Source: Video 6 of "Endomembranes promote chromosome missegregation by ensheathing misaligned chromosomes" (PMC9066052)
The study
The authors ask what happens in mitosis to chromosomes that are not aligned at the metaphase plate. The spindle sits in a region largely free of membranes (the "exclusion zone"), with endomembranes, mainly endoplasmic reticulum (ER), packed around it. They use live imaging and electron microscopy of human cell lines.

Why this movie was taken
It is an example from the live imaging that follows single cells through mitosis. The cell is a human RPE-1 cell stably expressing GFP-Sec61β (green, marks the ER), with DNA stained by SiR-DNA (red; overlap with green looks orange or yellow). It was pretreated with GSK923295, a CENP-E inhibitor (150 nM for 3 h, then washed out), to make misaligned chromosomes more frequent, and was chosen as an example with a misaligned chromosome. Single merged panel. The printed clock is hh:mm, from 00:00 to 00:57 in 20 frames (about 3 min apart if evenly spaced). Scale bar 10 µm.

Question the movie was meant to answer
How does mitosis proceed in this cell, where do its chromosomes lie relative to the ER, and what becomes of them?

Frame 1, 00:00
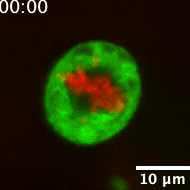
This RPE-1 cell has entered mitosis and is in prometaphase, gathering its chromosomes into a plate that is not yet complete. Its nuclear envelope has broken down, so no membrane rim surrounds the DNA. The ER, reported by GFP-Sec61β, fills the rounded cytoplasm but leaves a central clearing, the exclusion zone. The unlabelled spindle must lie there, probably with its halves in the two ER-poor pockets flanking the DNA.

Normally, kinetochores capture microtubules, and the kinesin CENP-E carries chromosomes stranded near the poles to the equator. The spindle assembly checkpoint delays anaphase until kinetochores are attached. Here CENP-E was inhibited and then released, so most chromosomes can congress while a few may stay behind.

Most of the SiR-DNA signal forms a thick, ragged band across the clearing. Small DNA spots lie apart from it: one within the ER beyond one face of the plate, a fainter one beyond the opposite face, and one beside an end of the band. The first two are probably polar chromosomes left by the CENP-E block. Their overlap with Sec61β suggests they sit among ER membranes, although blur in depth could also mix the signals. The movie can now test whether they rejoin the plate, or whether the surrounding ER keeps them from doing so.

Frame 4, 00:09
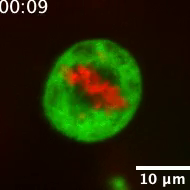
The main chromosome mass is congressing into a tighter metaphase plate, while the chromosomes left near the poles are not joining it. Over 9 minutes the ragged SiR-DNA band narrows into a more compact bar, with a clump still protruding from one face. Microtubule pulling and pushing on kinetochores and arms probably drives this, helped by restored CENP-E if washout is complete.

The two outlying spots keep their places on opposite sides, on a line roughly perpendicular to the plate, which strengthens the polar-chromosome reading. One remains well inside the Sec61β-labelled ER and ends slightly farther from the plate; the other sits at the ER border of the exclusion zone. ER could be hindering them, but missing or incorrect microtubule attachments would look the same. The DNA at the plate's end also persists, close beside the plate.

No sister chromatids separate, consistent with a checkpoint still holding anaphase, though its activity is not labelled.

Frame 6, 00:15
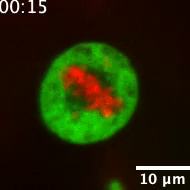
The cell is still holding in prometaphase, with its two polar chromosomes stranded while chromosomes at the plate keep shifting. The plate no longer tightens as it seemed to earlier. It stays lumpy, with DNA projecting from one face into the exclusion zone and a clump at one end bulging against the Sec61β-labelled ER. This probably reflects kinetochores and arms still being pushed and pulled by microtubules. The DNA beside the plate's other end now merges with the main mass, so it may have joined, or it may have left the focal plane.

Both polar spots stay outside the plate, one within the ER and one at its border. The plate and the line joining the spots turn slightly in the same direction, by roughly 10°. That suggests the spindle is rotating and that the spots move with its poles, perhaps through microtubules, although ER moving with the spindle could also carry them. The absence of chromatid separation fits continued checkpoint delay.

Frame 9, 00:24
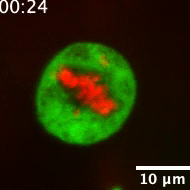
The cell is still held before anaphase, but one of its two polar chromosomes has begun to congress. The chromosome that started in ER at the exclusion zone's margin moves about 1 µm toward the equator between 00:15 and 00:24, from about 5.5 to 4.6 µm from the plate's axis, while the plate keeps its place in the cell. It now reaches the edge of the ER-poor zone. In RPE-1 cells released from the same inhibitor, polar chromosomes approach slowly at first and then faster (PMC12540835), so returning CENP-E activity may be responsible, although neither motors nor kinetochores are labelled here.

The deeper chromosome stays surrounded by Sec61β-labelled ER, about 6 µm from the plate's axis. The two therefore begin to behave differently although they share the same drug history; their attachments, their surrounding membranes, or both could differ.

The main mass looks most compact at 00:21, but by 00:24 some DNA again projects toward the ER-embedded chromosome, so chromosomes in the plate are probably still moving under microtubule and arm-ejection forces. Faint DNA lies in the ER just beyond one plate end, where DNA seemed to merge earlier, so that chromosome may only have left focus rather than joined. No chromatid separation is visible, as expected if unattached kinetochores keep the checkpoint active.

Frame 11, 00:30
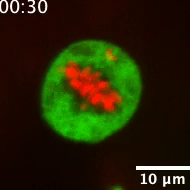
The cell still shows no clear anaphase, but the border chromosome has left the ER and entered the exclusion zone on its way to the plate. It now lies about 1 µm inside the zone's edge and about 3.7 µm from the plate's axis, against 4.6 µm at 00:24, and the gap between the two polar chromosomes has shrunk from nearly 12 to about 10.5 µm since 00:09. Sec61β signal at that chromosome falls as it crosses. The ER edge recedes slightly beside it, but the chromosome itself moves further, so attached microtubules probably draw it inward, perhaps helped by membranes giving way.

The deeper chromosome, now visibly bent, stays surrounded by Sec61β-labelled ER and is no closer to the plate. Continued congression on one side but not the other fits ER hindering the embedded chromosome, but faulty kinetochore attachment remains equally possible.

Within the plate, arm-like projections reach toward the ER-embedded chromosome at 00:27, and by 00:30 the SiR-DNA resolves into clumps in roughly two uneven rows. This could be chromosomes oscillating or seen at a different depth, or the very start of chromatid separation; no continuous gap divides the rows.

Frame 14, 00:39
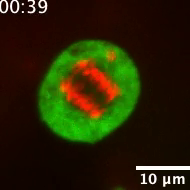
The cell has entered anaphase with one chromosome still stranded in the ER. The plate is a single compact bar through 00:36. By 00:39, sister chromatids form two parallel sets about 5 µm apart, so cohesion was lost abruptly, presumably through APC/C-activated separase once checkpoint signalling fell. The two rows at 00:30 were therefore rearrangement within the plate, not early separation.

Just before this, the border chromosome neared a projection from the plate at 00:33 and was no longer distinct by 00:36. It probably congressed late, though it could have left focus.

The deeper chromosome stays among Sec61β-labelled membranes, without visibly splitting or moving to the plate. Its kinetochores may have been attached, perhaps both to one pole, which could satisfy the checkpoint; weakened signalling is another possibility.

The separating chromatids occupy the former ER-poor pockets and meet ER at their outer ends, while the space between them remains ER-poor. Faint DNA there may be trailing arms or lagging chromatids.

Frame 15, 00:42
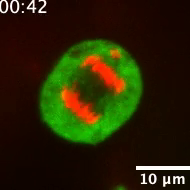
The sister chromatid sets are now well into anaphase, moving apart from about 5 to 8 µm, or roughly 1 µm/min. Shortening kinetochore microtubules and spindle elongation could both contribute, but without a spindle label they cannot be separated. The faint DNA between the sets has largely cleared, apart from a short projection from one set, so it was probably trailing arms rather than chromatids left at the equator. Each set forms a more compact bar, one with a curved end segment.

The stranded chromosome remains among Sec61β-labelled ER and shows no clear splitting. It shifts outward by about 1 µm, perhaps with the elongating spindle or drifting membranes, but the nearer set moves faster and narrows the gap, with ER still between them. It could therefore end up on that side of the cell without joining the main mass.

Sec61β signal is advancing into the equatorial edges of the zone between the sets, while its centre stays ER-poor. No cleavage furrow is clear yet.

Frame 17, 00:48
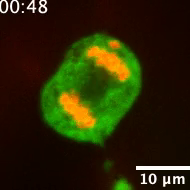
The cell is passing from late anaphase into telophase, and ER is apparently wrapping the segregated chromatids to rebuild nuclear envelopes. Sec61β overlap appears first at the ends and pole-facing edges of both sets at 00:45, then spreads across them by 00:48. Out-of-focus ER could add some signal, but the surrounding ER does not brighten to match, so membrane recruitment to chromatin fits better.

Separation slows to about 0.4–0.5 µm/min, reaching roughly 10.5 µm, as the cell lengthens. A shallow indentation on one equatorial side and flattening opposite suggest that furrowing has begun, presumably through an actomyosin ring. ER advances inward from the sides, but the centre stays ER-poor, probably occupied by central-spindle microtubules.

The stranded chromosome moves outward again and now lies near the polar cortex. The nearer set has almost reached it, with only a thin ER-containing gap between. It was already ER-associated before anaphase, so it may be enclosed separately, as a micronucleus; that outcome is not yet visible.

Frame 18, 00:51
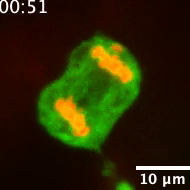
The cell is now in telophase with cytokinesis under way. The cleavage furrow has deepened clearly on one equatorial side, while the opposite side is only slightly drawn in, so the presumed actomyosin ring is ingressing asymmetrically. The chromatid sets reach about 12 µm apart, gaining a little over 1 µm in 3 minutes, so they keep the slower pace of roughly 0.4–0.5 µm/min. Both sets move outward within the cell as it lengthens, which suggests spindle elongation, although the spindle is not labelled.

Sec61β-labelled ER is filling the zone between the sets, partly as streaks along the division axis, so the exclusion zone is breaking down, perhaps as the central spindle compacts. A small ER-poor pocket remains on the polar side of the farther set, where that set curves; it may mark the spindle pole.

The stranded chromosome continues slowly outward with its pole, remaining about 1.5 µm from the cortex. It remains separated from the nearer set by a thin strip of ER, so it has not merged, and separate enclosure is still possible.

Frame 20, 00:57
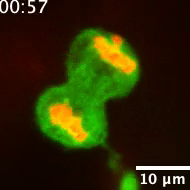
The cell is completing telophase while the furrow cuts it into two daughters, and the stranded chromosome is ending up in the daughter formed at its pole. The lagging side of the furrow now ingresses fastest, becoming a sharp cleft by 00:57, so the presumed actomyosin ring acts from both sides and narrows the neck from roughly 13 to 8 µm. The sets continue apart steadily, to about 15 µm.

Sec61β overlap strengthens unevenly along the chromatin edges, consistent with nuclear envelopes reforming, while ER fills most of the zone between the sets. A clear pocket remains beside the set nearer the stranded chromosome.

That chromosome keeps moving outward with its pole and stays close beneath the polar cortex. The ER strip has been partly bridged by a chromatin projection from the nearer set, so it now appears to touch that set. It remains distinct, with less Sec61β overlap. The movie ends before showing whether it joins that nucleus or forms a micronucleus; if both sisters stayed together, the daughters would be aneuploid.

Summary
The spindle aligns chromosomes inside an ER-poor exclusion zone, while the checkpoint normally delays anaphase until kinetochores are attached. In this RPE-1 cell, most chromosomes formed a plate, whose shape fluctuated as they probably kept being pushed and pulled by microtubules. Two small chromosomes, probably polar ones left by the CENP-E block, began on opposite sides, both overlapping ER. One, at the zone's margin, moved gradually toward the plate from about 00:15, entered the exclusion zone by 00:30 and reached the plate at 00:33–00:36, though its last step could be loss of focus. The other remained among Sec61β-labelled ER.

Sister chromatids separated by 00:39, about 5 µm apart, presumably after checkpoint silencing. They parted at about 1 µm/min at first, then at 0.4–0.5 µm/min, reaching about 15 µm by 00:57. ER signal overlapped the segregated sets from 00:45, consistent with envelope reassembly, and filled most of the former exclusion zone. Furrowing was suggested at 00:48 and clear at 00:51; by 00:57 it had left a neck of about 8 µm. The stranded chromosome moved outward with its pole and stayed near the polar cortex of one daughter.

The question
The movie answers partly. It clearly shows anaphase and furrowing proceeding with one chromosome misaligned (00:39–00:57). That chromosome lies among ER beyond the exclusion zone from 00:00, whereas the plate lies within the zone (00:00, 00:15). It fails to congress, shows no clear splitting, and ends in one daughter, distinct but apparently touching the main chromatin (00:57).

Whether it forms a micronucleus or joins that nucleus is not shown, nor whether its sisters stayed together. Fluorescence overlap cannot establish membrane wrapping, and one cell without perturbation cannot show that ER prevents alignment; faulty attachment could produce the same result. In the study's companion movie of HCT116 cells, a misaligned chromosome reached the main mass after ER clearance but stayed out in the control cell, which supports a hindering role for ER there.

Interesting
1. The stranded chromosome, embedded in ER throughout, shows less Sec61β overlap at 00:57 than the main sets. Its envelope may assemble differently or later, or its small size and depth may mislead. Confidence is low to moderate; image lamin B1, LBR and nucleoporins in z-stacks, then use correlative electron microscopy.

2. The two outlying chromosomes begin at similar distances from the plate but differ in fate: one leaves the ER margin (00:24–00:30) and probably rejoins, while the other stays embedded. Membranes could limit rescue, or their attachments could differ. Confidence is low with one of each; track kinetochores, microtubules and Mad1 in many cells, and displace ER experimentally.

3. A thin Sec61β-containing process links one daughter to a bright ER-positive body outside it from 00:51, extending from a point on the cell surface seen earlier. It could be a retained extension from before rounding, or a neighbour's process. The link is visible, its identity uncertain; test with membrane and actin markers, and photoactivated ER.

